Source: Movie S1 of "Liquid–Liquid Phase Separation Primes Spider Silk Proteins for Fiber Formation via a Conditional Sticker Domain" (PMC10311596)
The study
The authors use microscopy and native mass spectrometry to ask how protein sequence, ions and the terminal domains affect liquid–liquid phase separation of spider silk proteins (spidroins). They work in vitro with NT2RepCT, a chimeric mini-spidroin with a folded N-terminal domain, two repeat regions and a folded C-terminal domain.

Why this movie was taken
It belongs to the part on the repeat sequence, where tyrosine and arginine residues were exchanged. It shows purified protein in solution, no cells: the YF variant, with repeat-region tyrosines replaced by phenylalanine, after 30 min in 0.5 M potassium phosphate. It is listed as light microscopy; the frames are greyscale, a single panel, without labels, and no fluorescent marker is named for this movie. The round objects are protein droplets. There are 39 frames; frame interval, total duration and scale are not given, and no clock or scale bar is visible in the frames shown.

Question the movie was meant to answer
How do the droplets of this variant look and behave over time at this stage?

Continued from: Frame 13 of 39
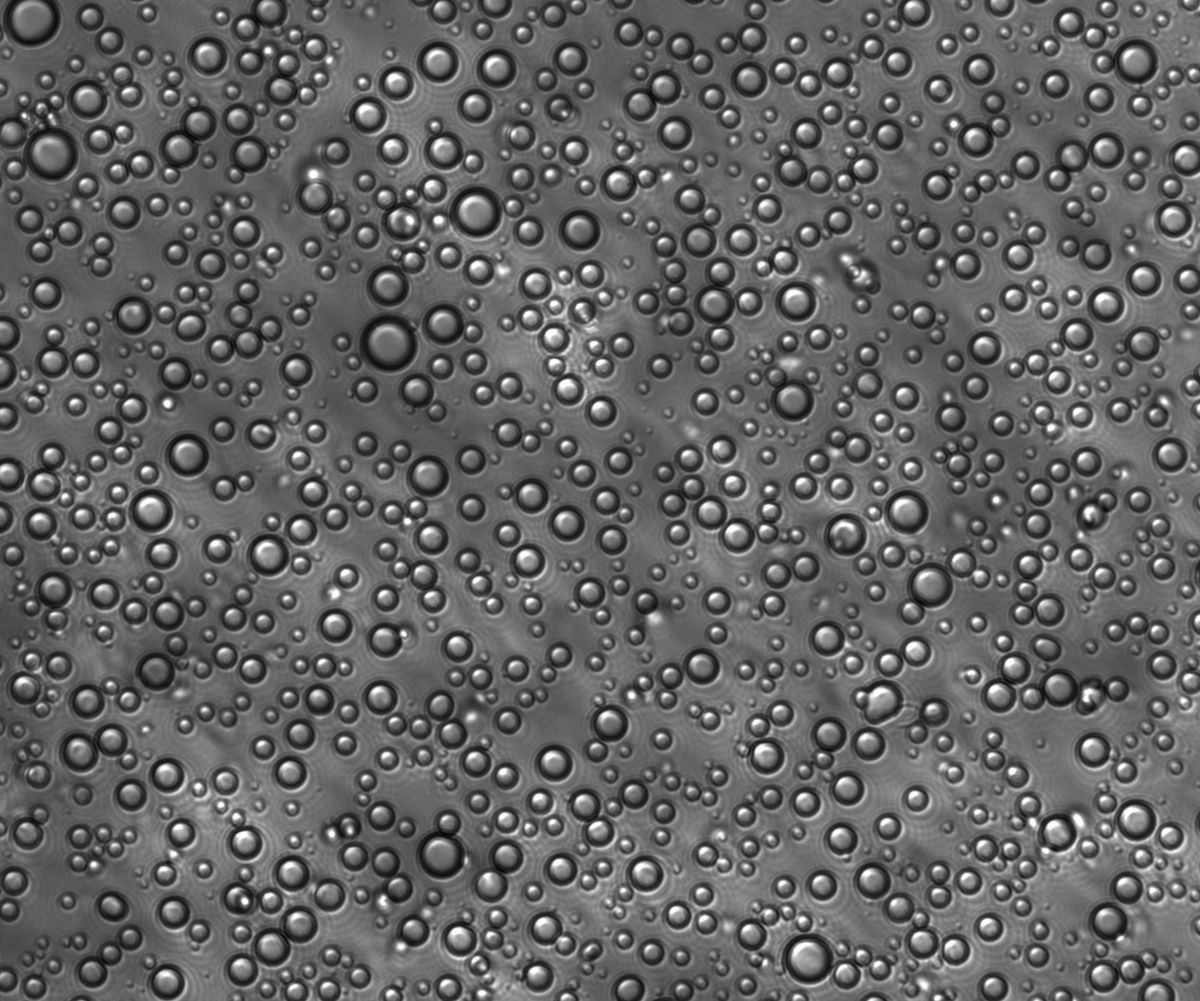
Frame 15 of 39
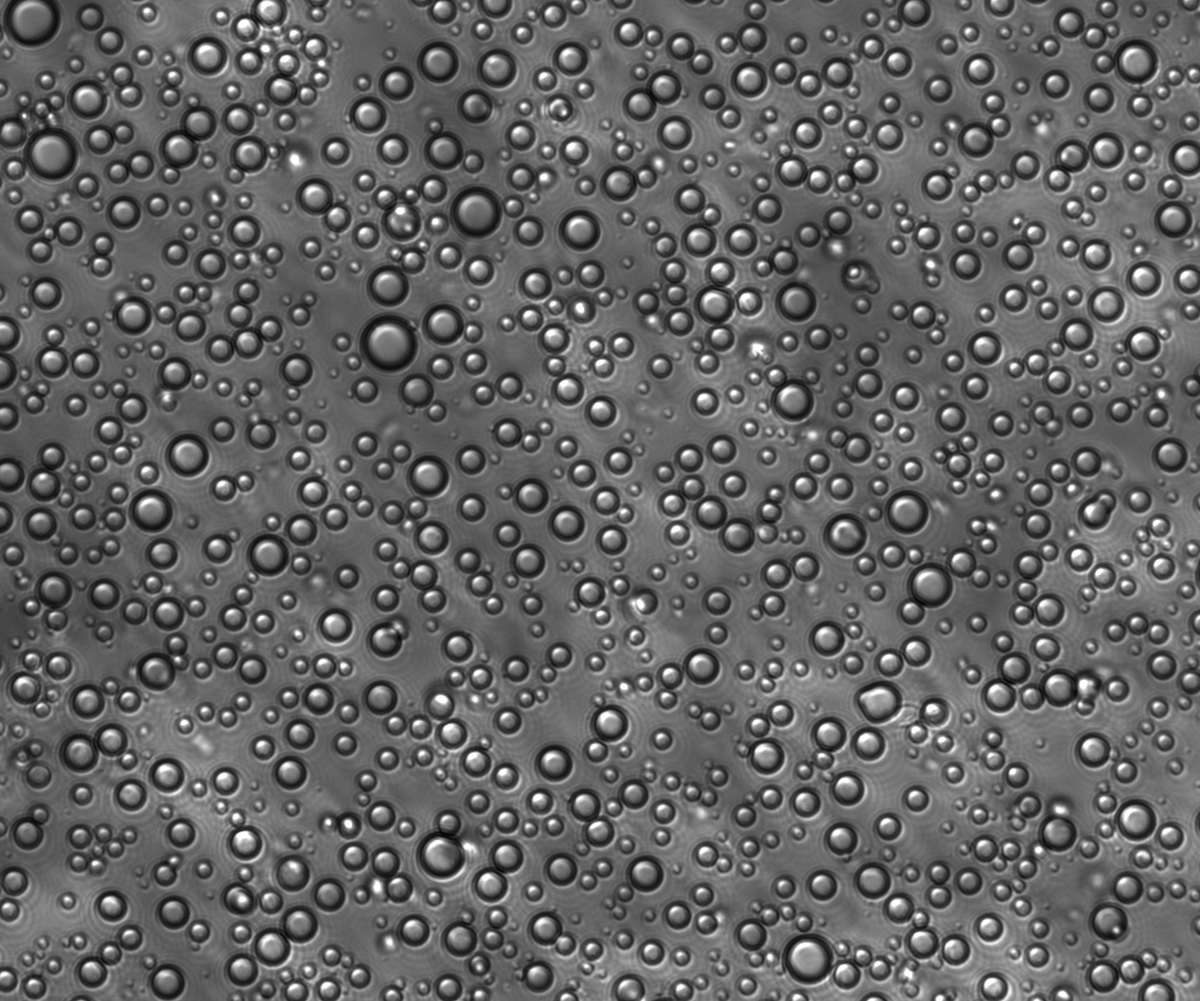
The same YF droplet can fuse with its contacts one after another. The larger droplet left of the peanut's cluster, which had already taken in one neighbour, now absorbs the second: the small droplet at its edge loses its separate outline, and by this frame the shared body has only a blunt point on that side. This strengthens the idea that each interface opens separately, probably when its film of dilute phase ruptures. A faint strand still links the body to a droplet beside it without visibly pulling them together; its nature is unclear.

Earlier fusions finish rounding. The former peanut is now nearly circular, and so is the oval near the lower left, so the dense phase still flows under surface tension, with no sign of hardening. Bright marks around a large droplet farther down mostly clear without a visible change in its size, which fits drifting droplets passing by rather than merging. Most other settled neighbours remain separate.

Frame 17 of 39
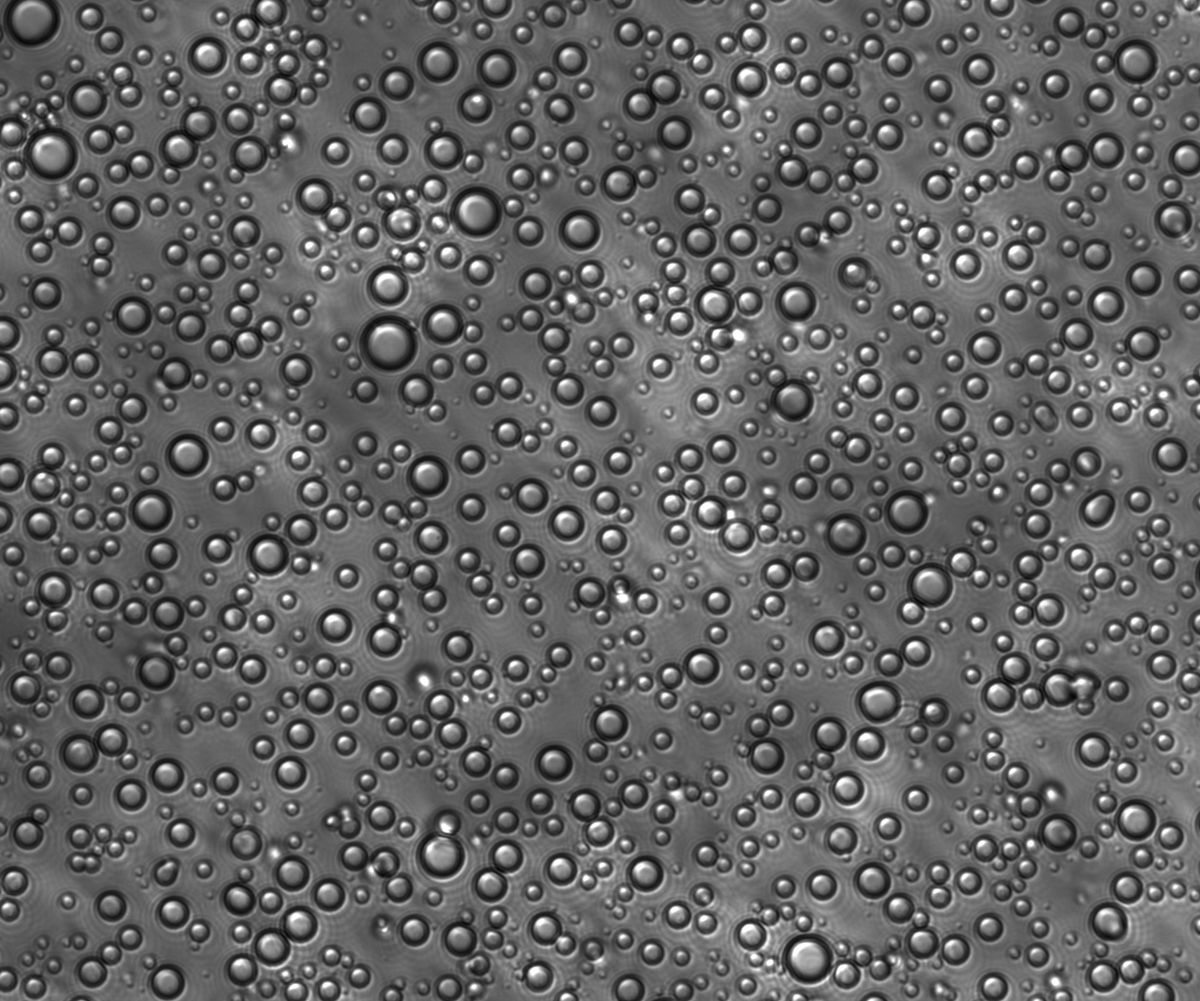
The YF droplets continue to fuse and flow, and one merger now includes a droplet that has only just settled. On the right side, a bright body that was out of focus above the layer has sharpened beside a smaller settled droplet; the two share a pear-shaped outline by the middle frame, and the body is now a smooth egg shape. Just above it, two small touching droplets become a peanut and then an oval, so they have probably fused too. Surface tension is probably drawing protein out of the tightly curved smaller lobe, where pressure in the dense phase is higher. Drifting droplets thus reach the layer and can merge with what they meet there.

The droplet that absorbed two neighbours has lost its blunt point and is a slightly stretched oval. The faint strand to the droplet beside it persists without drawing the two together, so it shows no sign of acting as a fusion neck. Lower right of these, another droplet now appears joined by a waist to a bright neighbour that has been drifting toward it, but that neighbour could still be lying overhead. Most settled contacts remain unfused.

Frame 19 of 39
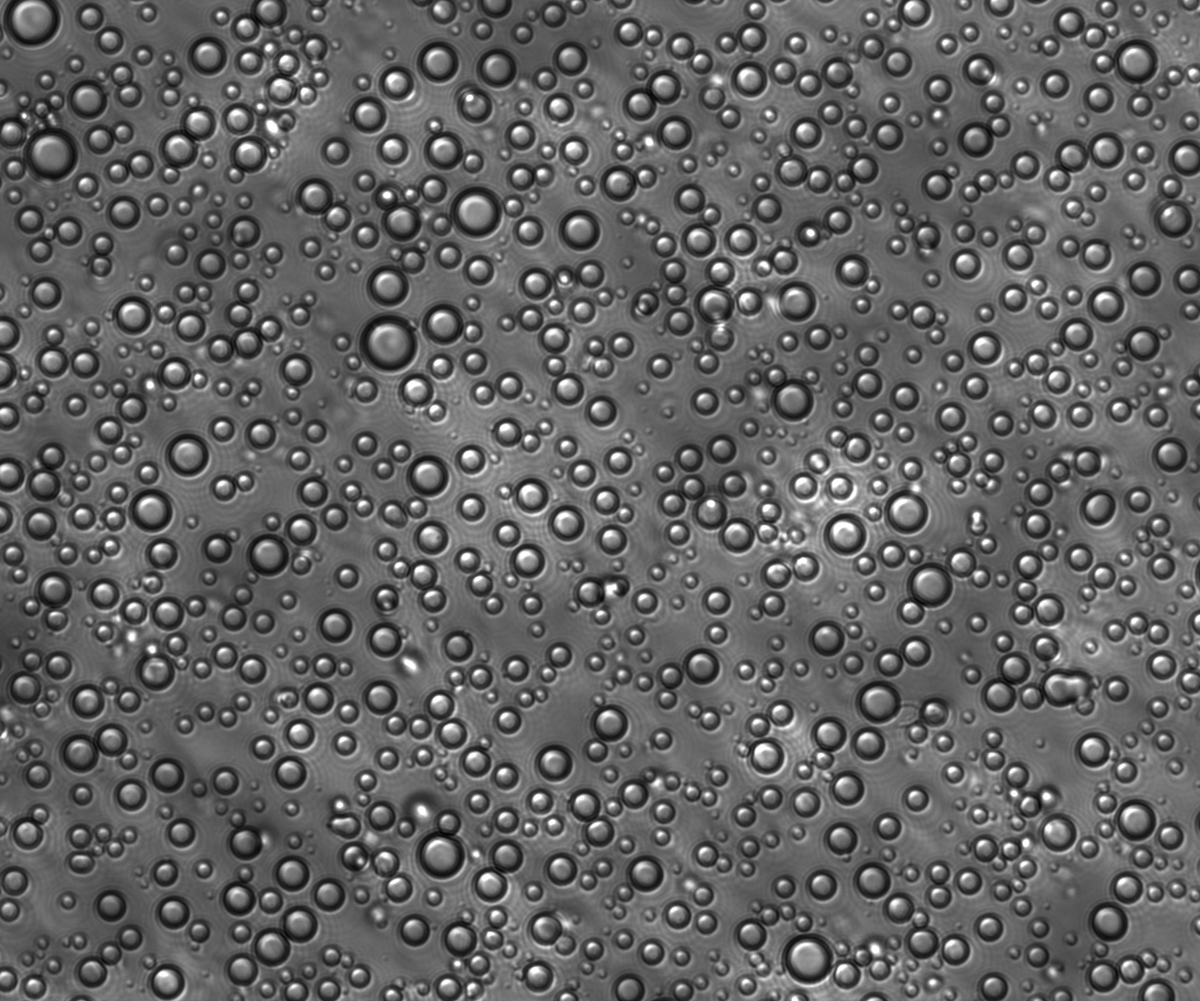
The YF droplets keep fusing, and arrivals from above now enlarge the settled layer. The pair joined by a waist at lower right looks like a true merger: the two lobes keep their place and share a shorter, blunt outline with a shallower waist, so the bright partner has probably settled and merged rather than lain overhead. Its slower start than the small pairs may reflect a neck that widens gradually, or a partner only just coming into contact.

The egg-shaped droplet above it becomes nearly round over the same interval, so that fusion goes almost to completion. Near the lower left, two tiny touching droplets contract into one small oval, probably another fusion. The dense phase therefore still flows under surface tension without the repeat tyrosines' hydroxyls.

In the upper right part of the field, a large mottled body clears into a single round droplet where a much smaller settled one had been. A drifting droplet has probably landed there and taken the small one in. Other bright bodies still lie over or beside settled droplets without a shared outline, so they may yet merge or pass by. The faint strand still draws nothing together, and most settled contacts remain unfused.

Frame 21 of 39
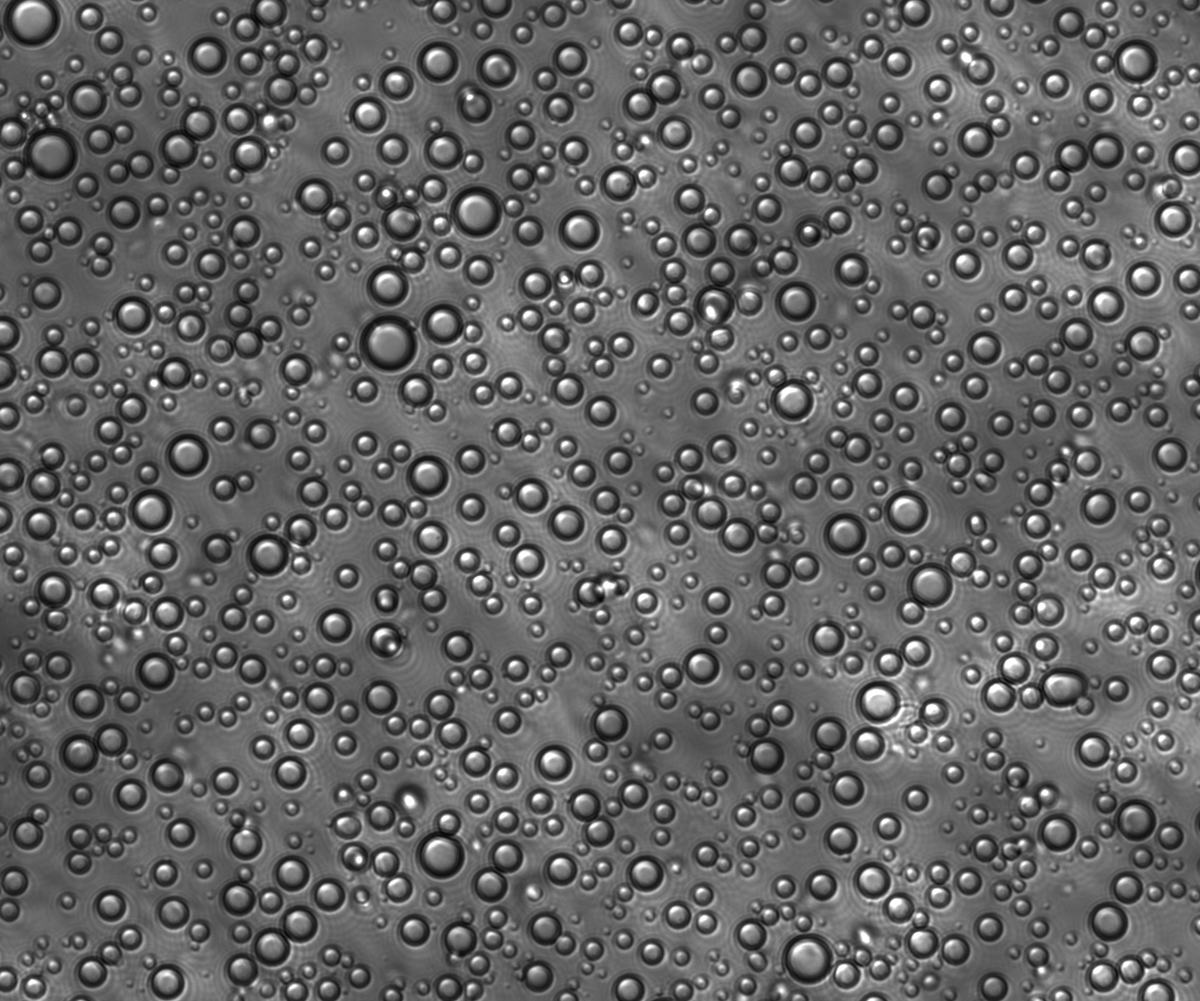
The waist-joined YF pair at lower right is now confirmed as a fusion. Its two lobes blend over the interval, still showing a shallow waist one frame step ago, and now form one smooth oval with neither half moving off. Surface tension is probably widening the neck and drawing the dense protein together. A small droplet against the oval's lower edge keeps its own outline even while the oval changes shape, so that interface has not opened.

Older fusions finish: the formerly egg-shaped droplet above becomes nearly round, as does the tiny oval toward the lower left. The dense phase therefore still flows, with no visible hardening.

Overhead, one bright drifting body reaches a settled droplet left of centre and now overlies it; whether they will merge is unclear. The droplet just above that host also carried a bright spot and is now egg-shaped, so its visitor has probably begun to merge with it. Elsewhere, a bright patch clears and leaves the droplets beneath unchanged in size, so not every visitor joins. The faint strand persists, and most contacts remain unfused.

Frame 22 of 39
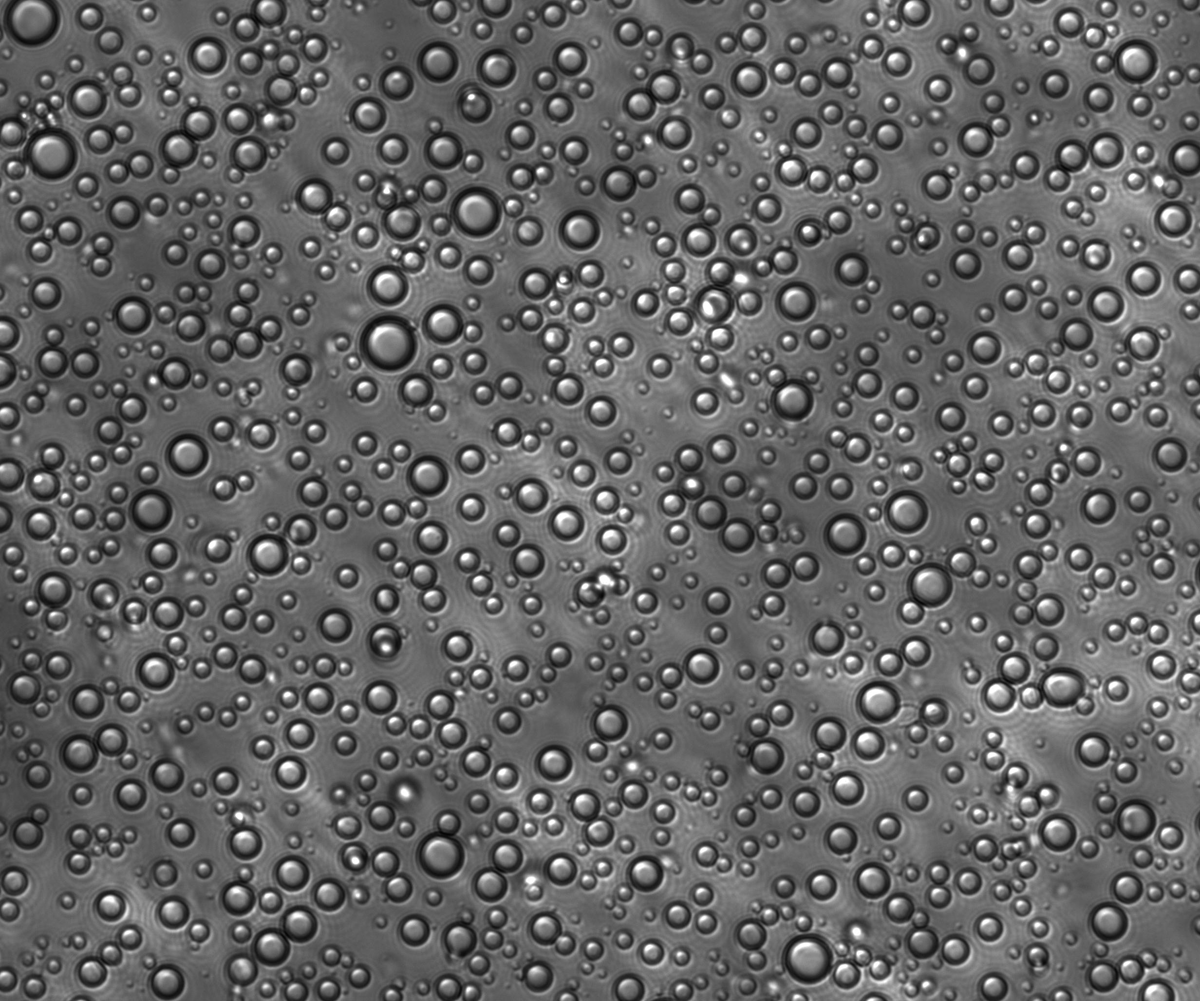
The newly fused YF droplet at lower right is still rounding: its dense phase flows inward from the ends, so the oval is now shorter and fuller than one frame step ago. The gradual finish fits surface tension working against viscosity, since the driving force weakens as the outline nears a circle. The small droplets against its lower edge and its side still keep their own outlines, so this flow has not opened their interfaces.

Well above this cluster, two small elongated bodies become fuller and rounder. One of them formed where a drifting droplet met a settled one, so a quick fusion is the likelier reading than distortion by a passing droplet. Nearby, a mottled droplet clears at the same size, and the bright patch beside a large droplet disperses without visibly enlarging it, so these visitors probably did not merge. The bright body left of centre remains over its settled droplet and may be caught there, but no shared outline has formed. The faint strand and most unfused contacts persist.

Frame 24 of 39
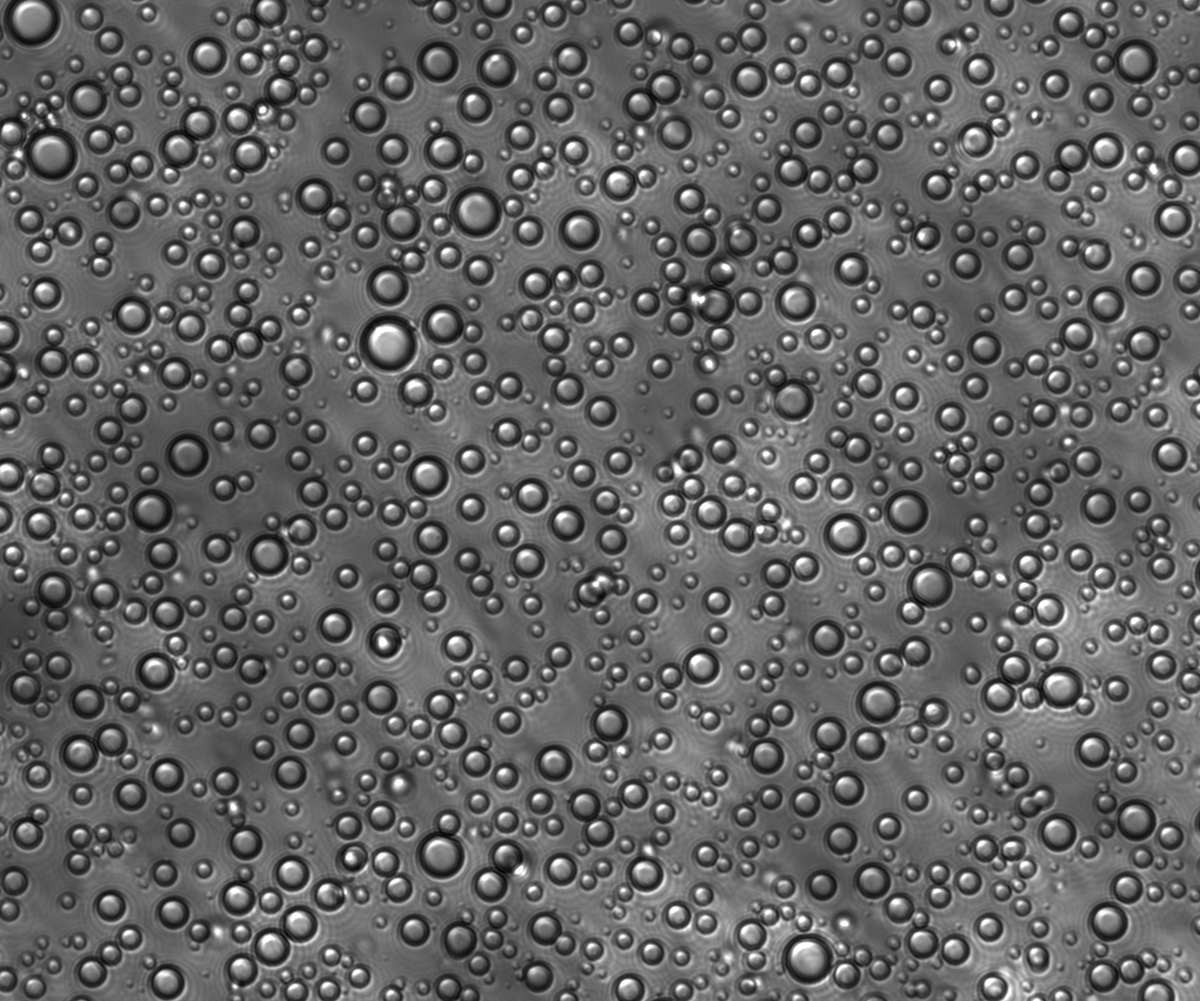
The YF droplet formed by the large merger at lower right now nearly completes its relaxation: its oval outline shortens with each frame step and is almost circular. Its dense phase has therefore flowed all the way back toward the smallest surface, and no residual lobe suggests hardening. The small droplets at its side and lower edge have kept separate outlines throughout, so reshaping a neighbour is not enough to open an interface. Just above and to the left, two tiny bodies become one elongated droplet, probably another fusion. Below the cluster, a droplet and a recently arrived neighbour that touched one frame step ago now share a two-lobed outline.

Overhead traffic has mixed outcomes. In the upper right part of the field, two settled droplets lose most of the bright marks that covered them and look somewhat wider than before the marks came, so they have probably absorbed their visitors; others farther down become mottled as new bodies cross them. The bright body left of centre still sits within its droplet's outline; this lasting association suggests capture, but overlap remains possible. The faint strand is unchanged, and most settled contacts stay unfused.

